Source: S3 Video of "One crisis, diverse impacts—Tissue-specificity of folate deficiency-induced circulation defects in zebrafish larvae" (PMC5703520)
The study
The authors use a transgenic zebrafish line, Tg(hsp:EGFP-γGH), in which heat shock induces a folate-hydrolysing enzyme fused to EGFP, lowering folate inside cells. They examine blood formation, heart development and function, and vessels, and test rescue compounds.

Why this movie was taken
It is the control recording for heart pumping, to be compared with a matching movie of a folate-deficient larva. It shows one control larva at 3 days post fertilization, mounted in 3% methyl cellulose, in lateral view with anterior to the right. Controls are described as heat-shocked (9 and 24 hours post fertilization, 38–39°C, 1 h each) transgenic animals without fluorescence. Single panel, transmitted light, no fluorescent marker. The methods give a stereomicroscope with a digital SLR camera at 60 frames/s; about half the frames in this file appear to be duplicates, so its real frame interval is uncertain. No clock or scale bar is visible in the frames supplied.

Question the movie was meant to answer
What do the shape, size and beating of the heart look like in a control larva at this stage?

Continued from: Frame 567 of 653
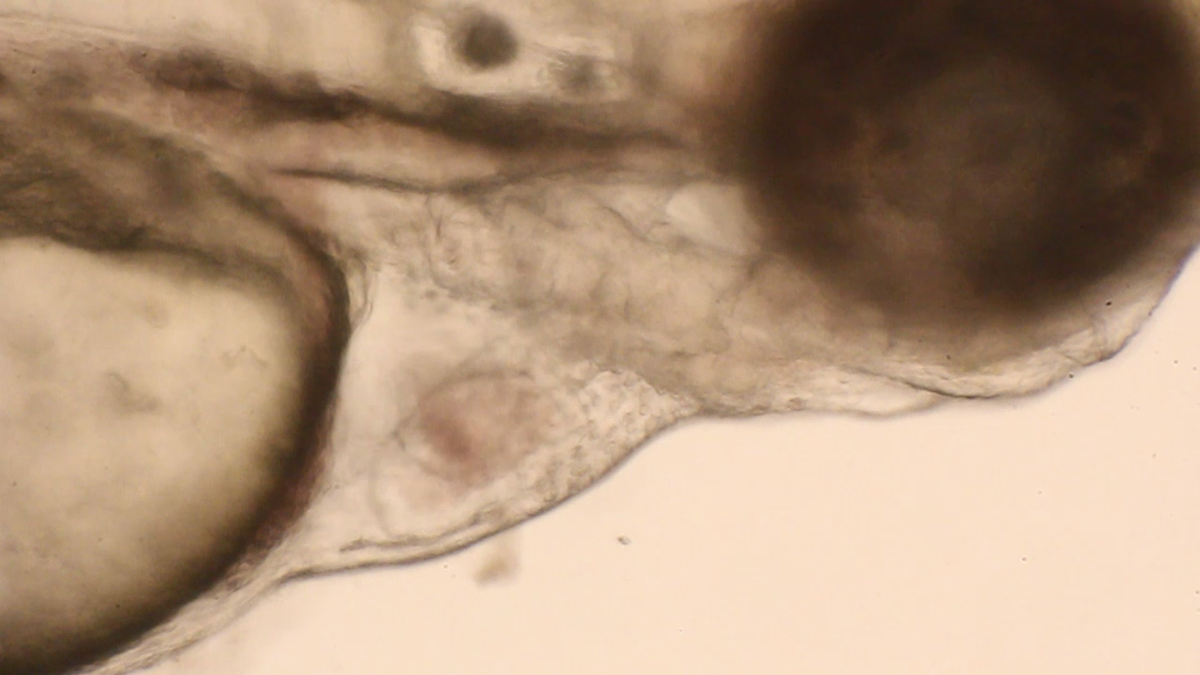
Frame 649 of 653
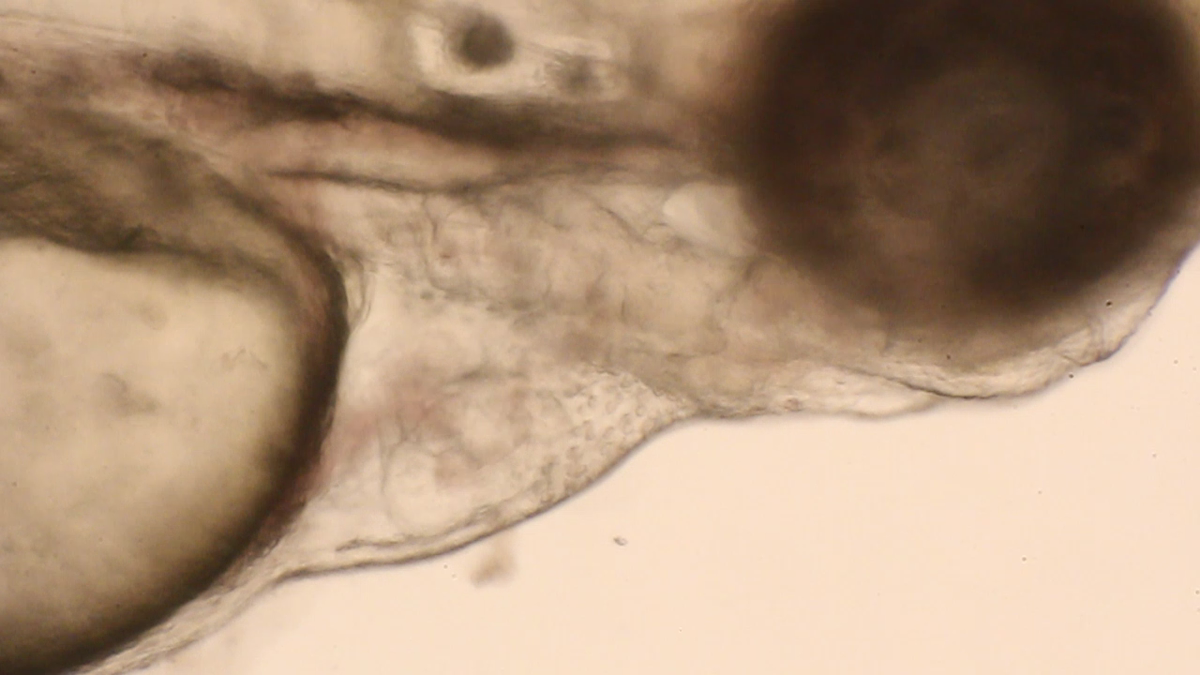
The ventricle is in late systole and the atrium is refilling, so the heart ends the recording much as it began, after about three and a half more beats. Blood again streams from the yolk surface into the atrium while the ventricle's yolk-facing end draws in and clears, leaving a few red cells deeper inside. A close match lies 22 frames earlier, slightly further into ejection, and the previous note's early-diastolic state recurs about 69 frames later, or three cycles. Pacemaking and one-to-one conduction therefore appear steady to the end.

The latest beat repeats the quiet start of filling seen in the first. A small cluster of distinct red cells appears in the still-small ventricle while the venous inlet is still full, and stays as the atrial band narrows, just before the dense bolus. If these are the first cells through the canal, it begins to open before the atrium has visibly emptied; residual cells redistributed as the wall relaxes are equally possible.

Full filling, strong emptying and an unswollen pericardium make this a healthy-looking control, although absolute rate and output remain unmeasured.

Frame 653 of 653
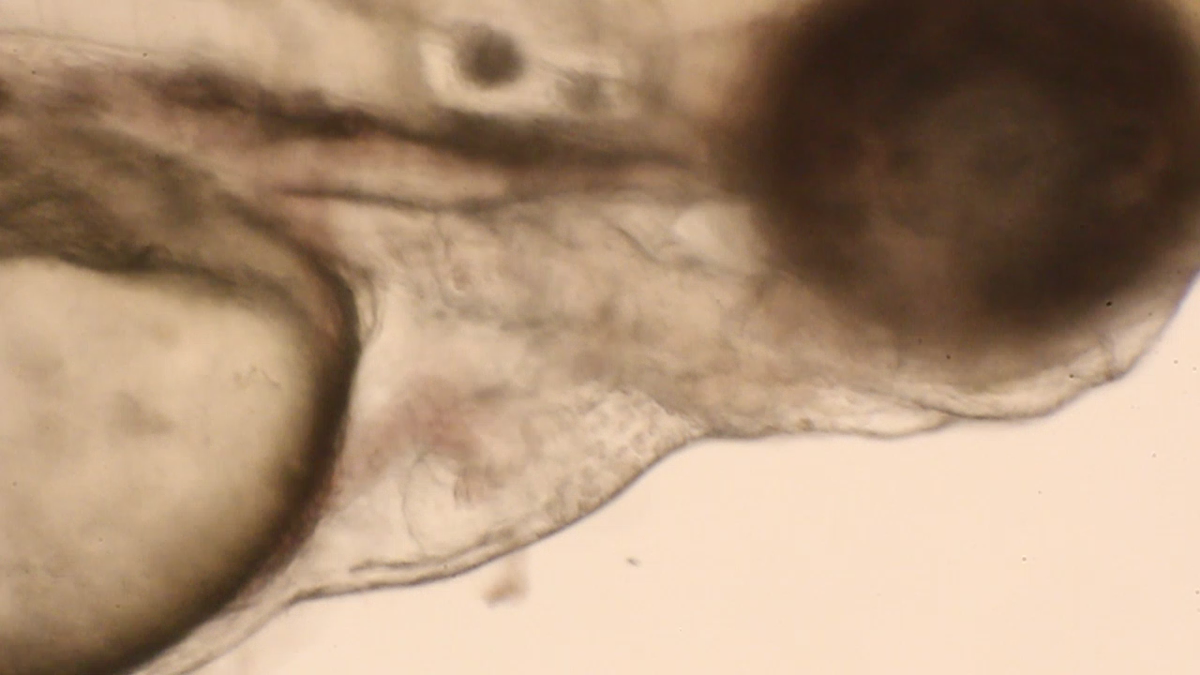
The ventricle is reaching end-systole as the recording stops, while the atrium goes on filling. Relative to the yolk, the ventricle's rounded end draws in only slightly farther. The red cells deeper inside it first thin out, and by the last frame a small cluster of distinct cells shows there again, much as it did at the end of systole in earlier beats. Meanwhile, the atrial blood above becomes a broader, denser patch that still connects to the blood over the yolk. This matches the slow end of ejection seen in the first cycle, when venous return continues before the next atrial contraction. The ventricle has not begun to expand.

The yolk, eye and pericardium shift together with loose debris in the surrounding medium, so this is the dish or camera moving, not a swimming twitch or a change in the heart. The associated blur limits how precisely the final wall movement can be judged. The pericardium remains unswollen, and nothing here alters the picture of a regularly beating control heart.

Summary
The atrium and ventricle pump in alternation, moving venous blood from the yolk surface toward the gill arches. The ventricle ejects blood through frames 1–11 while the relaxed atrium fills behind it, and a faint tint above the front of the ventricle brightens with each ejection, probably blood in the outflow tract. The ventricle then stays small for about a quarter of the cycle. By frame 17 the atrium empties from its venous side and packs red cells into the ventricle, which is full by frame 23. This order fits pacemaking at the venous inlet and delayed conduction through the atrioventricular canal, although electrical activity is not visible.

About 28 cycles follow the same pattern, one ventricular beat per atrial beat. The period is 22.9 frames, varying by only about 0.3 to 0.4 frame between beats, with no missed beat. Comparable filling recurs near frames 253 and 459, and at frame 653 the ventricle nears end-systole as the atrium fills. The pericardium never swells. The whole field, debris included, drifts slowly and jolts at the end, without lasting change in the heartbeat. Shortening probably reflects calcium-triggered contraction of ventricular myocytes, inferred rather than imaged.

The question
The movie answers this partly. Shape and rhythm are clear: the full ventricle is a smooth-ended oval with a clear rim (frames 23 and 459), and the atrium lies above and behind it, partly overlapping. In systole the ventricle's yolk-facing end draws in by roughly a quarter of the chamber's full length and becomes nearly clear (frames 11 and 653), while frame 17 shows atrial emptying. The beat is regular and one-to-one, without oedema or obvious backflow. Brief reverse flow through the canal is normal at about 36–72 hours (PMC8779957) and could be missed here.

Absolute size cannot be given without a scale. Rate is provisional, about 157 beats per minute if playback matches 60 frames/s; another laboratory reports 171 ± 6 at 72 hours (PMC13262856). Overlap obscures atrial outline, valves and stroke volume. One control cannot establish normal variation or a folate effect.

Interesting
1. The atrium accepts blood for most of each cycle; the inlet beside the yolk clears only briefly (frame 17, kymograph). The yolk margin beside the heart moves toward it as the ventricle empties, by somewhat under a tenth of the ventricular wall's travel, while the outer pericardial wall hardly moves. Ventricular shortening may help draw blood in within the shared pericardial space, although a fuller vein at that margin could contribute. The timing is fairly certain, the suction a guess. Tracking both chamber walls and red cells at high speed, then opening the pericardium, would test it.

2. Distinct red cells gather inside the small, still ventricle before the atrium has emptied (frames 13–15 and 631). They may be early inflow through an opening canal, or residual cells regathering. The wall swings out only as the atrium empties, as in other larvae, where the ventricle widens little before atrial contraction (PMC8771564). The clear zone between wall and cells then halves, so the wall is not outrunning the blood. The order is fairly certain, the source of the cells unknown. Labelled red cells and myocardium imaged by light sheet would distinguish these.

3. A fold at the ventricle's upper edge darkens in ejection (frame 253), fades at end-systole, and reappears as a line inside the chamber beside the entering bolus (frame 453). It may be an atrioventricular cushion or early leaflet; superior leaflets can form as early as 72 hours (PMC8794269). Its cycle is fairly certain, its identity less so. An endocardial reporter or Alcama staining would test this, and comparing folate-deficient larvae would show whether it changes.

